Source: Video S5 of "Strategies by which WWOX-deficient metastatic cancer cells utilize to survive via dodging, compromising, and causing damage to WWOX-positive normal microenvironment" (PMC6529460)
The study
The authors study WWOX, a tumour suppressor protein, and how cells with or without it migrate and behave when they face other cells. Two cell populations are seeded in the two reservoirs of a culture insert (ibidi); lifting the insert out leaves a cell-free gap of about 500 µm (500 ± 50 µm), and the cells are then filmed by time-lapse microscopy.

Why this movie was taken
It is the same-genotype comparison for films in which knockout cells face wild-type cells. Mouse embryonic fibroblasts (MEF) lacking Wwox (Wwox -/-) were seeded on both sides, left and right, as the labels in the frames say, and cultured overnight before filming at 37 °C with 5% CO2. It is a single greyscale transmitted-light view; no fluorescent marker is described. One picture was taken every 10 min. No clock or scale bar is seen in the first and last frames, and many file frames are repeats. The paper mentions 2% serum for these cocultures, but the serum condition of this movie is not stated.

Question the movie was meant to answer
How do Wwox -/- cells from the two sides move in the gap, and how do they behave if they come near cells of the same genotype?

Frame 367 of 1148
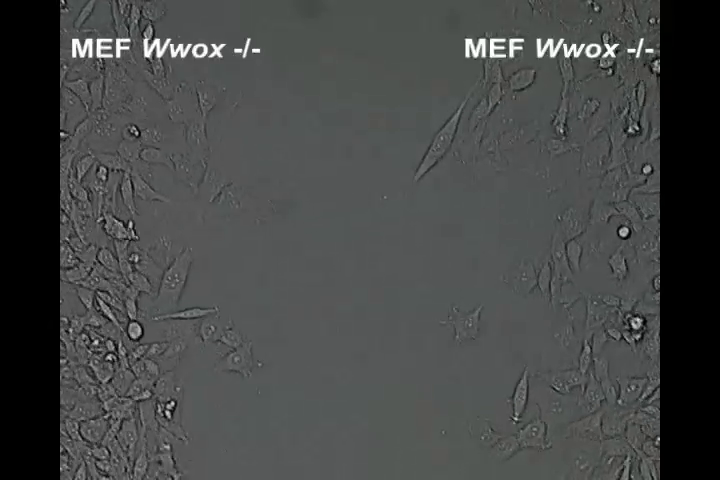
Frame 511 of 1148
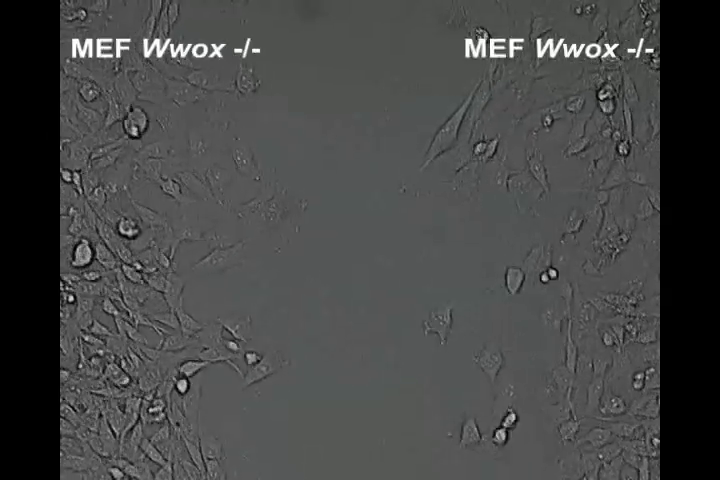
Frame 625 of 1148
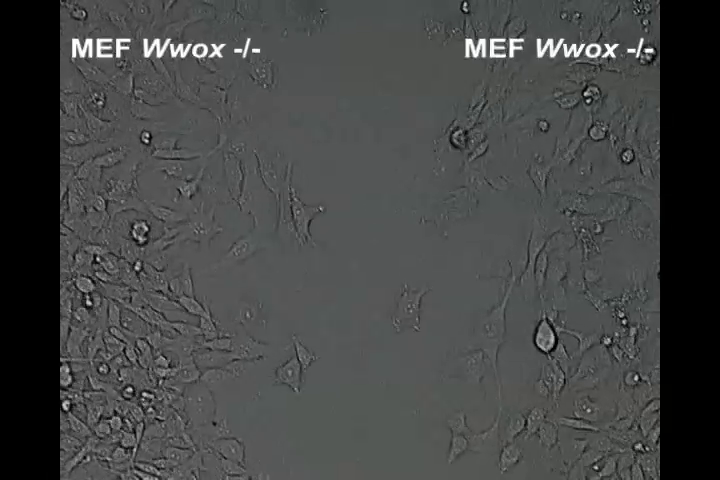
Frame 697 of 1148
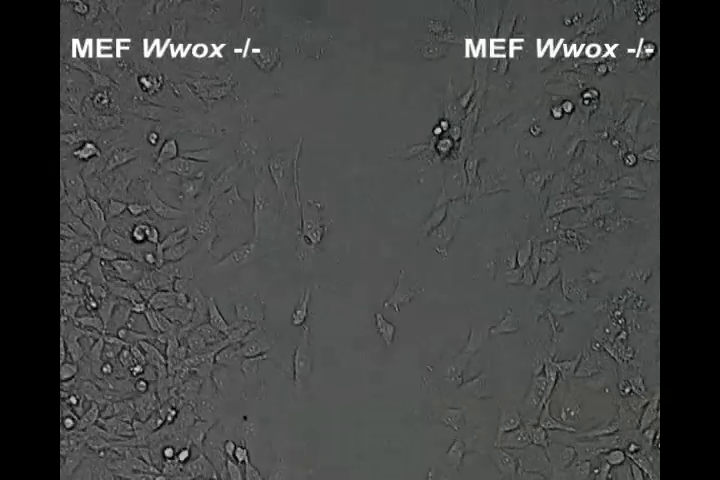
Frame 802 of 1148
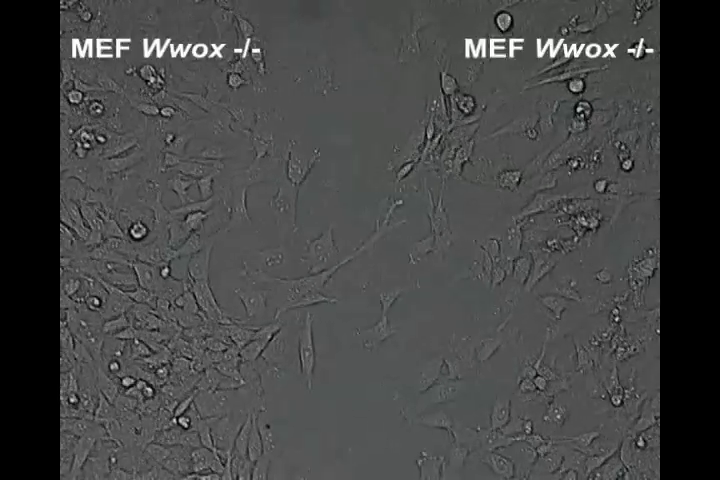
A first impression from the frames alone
A lobed, rounded cell stays intact for roughly 18 h, then suddenly turns ragged. Seen: a ragged cell at 360-367 contracts with blebs by 392. It then stays a thick, lobed or crescent-marked refractile ball in nearly one place until about 948, while many neighbours round, divide and respread. By 980 a ragged body occupies almost the same place. Known: mitosis in these films ends in about an hour or two, and apoptotic cells usually fragment within hours. Inference: such a long rounded state followed by abrupt breakdown could be prolonged arrest, failed cytokinesis, a dead but membrane-intact cell that lyses late, or a cell-in-cell structure, which would fit the crescent-like interior. The notes call it dead but do not explain the second, late transition.

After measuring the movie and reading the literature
An early-dead cell lingers, then changes shape
The 'arrested' round cell most likely died at the very start, by violent blebbing, then stayed for about a day as a compact corpse among living neighbours and late on shifted and lost its round shape without losing brightness.

The question was whether one cell in the left Wwox -/- population stays rounded and intact for about 18 hours and then breaks down, as an arrested or cell-in-cell body might. It concerns one cell and one late event. No death dye, membrane marker or z-stack exists, so membrane state and cause cannot be tested here.

The object is real. The file holds 226 distinct pictures with negligible field drift. At the stated 10 minutes each, the compact state from frame 385 to 951 lasts near 19 hours. The clock is uncertain, because the stamps in Fig. S5 do not match the number of pictures between its panels.

The cell was not intact. At 361 a flat cell lifts; over the next hour it blebs, sheds bodies and condenses. From 395 it is lobed with a satellite bead. That is how an adherent cell usually looks when it dies by apoptosis (established knowledge). Dividing neighbours are smooth, split and respread within several pictures; this body does neither to the end.

Identity is least secure at 671-695, when a touching neighbour divides and the template match falls to 0.35. By eye the lobed body remains.

The late change is real: between 945 and 959 the round body becomes ragged and moves about 15 pixels by eye and by the energy-centred track; the template track gave 6, with a failed match. Contrast does not drop: local SD goes from 27.6-29.4 to 31.6-35.8. Against my reading, it had faded slowly from 43.7 beforehand, which a slow membrane change could also give. I infer displacement by neighbours at about 55% and late rupture at about 25%.

Of three persistent bodies checked by eye, all three last for hours, but only this one shows the fast round-to-ragged change; another goes from ragged to rounder. Video S1 also has long-lived refractile bodies, by automatic tracking only. Wild-type absence was not tested.

The paper uses this movie for migration. Fig. S5 includes the ball, unmarked, at the panel edge, and Fig. 6c counts apoptosis in knockout cells in another setting. Corpses kept by living non-professional phagocytes and delayed rupture of uncleared apoptotic cells are known.

Verdict: long persistence and late shape change confirmed for this one cell; arrest and 'intact until sudden breakdown' not supported. It is an ordinary persistent corpse. Whether it lies on or inside a neighbour, and why it changed shape, cannot be told from one transmitted-light plane.

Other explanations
Late membrane rupture (secondary necrosis): for, the change takes about 20 min and contrast had been fading for hours; against, no swelling, ghost or contrast drop at the change, and the body moves. Untested without dye; about 25%.
Prolonged mitotic arrest or failed cytokinesis: for, round refractile shape; against, onset by lifting and blebbing with shed bodies, lobed from 395, no division or respreading; about 3%.
Cell-in-cell: for, crescent interior, faint encircling outline at 899-949, contact with a dividing cell; against, one focal plane cannot separate on from in. About 25% for an engulfed corpse (a version of the leading explanation), under 5% for a live inner cell.
Replaced by a different object: 941-961 is continuous, about 3% there; about 7% at 671-699, where the match drops.
Processing artefact: sharpening and compression exaggerate rims, but the shift is local; under 3%.

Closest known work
Nearest opened: PMC3312890 (passages). Astrocytes in scratch cultures bind, gather and engulf whole dead cells by time-lapse, and ingested material appears stored rather than degraded. Same: corpses kept by living non-professional phagocytes. Differs: astrocytes, with TUNEL and electron microscopy; here fibroblasts and no marker.
PMC13631255 (opened, passages): uncleared apoptotic cells proceed to membrane rupture, measured 8-10 h after induction in macrophages and Jurkat cells. Same: the two-step idea. Differs: dye and LDH evidence, other cells.
Listings only, not opened: PMC7461560 (fibroblasts take up apoptotic melanocytes), PMC5712531 (review, fibroblasts can engulf apoptotic cells), PMC10613160 (Wwox -/- MEF senescence escape).
Left as new: only that one such corpse is seen in this Wwox -/- culture, with an unexplained late shape change. No general finding.

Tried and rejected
Segmentation tracker: missed the object in 74 of 156 pictures and merged it with neighbours; discarded. Template tracker: jumped at 683, match 0.29 at 959; shape values discarded. Energy-centred contrast: used, only for the pictures printed. Automatic long-track counts (21 in main; 6 in S1) include a fixed dark speck, granular cells and identity swaps, so they are upper bounds. A body that appears at 885 and is ragged by 899 was not followed. Video S10 was opened by mistake.

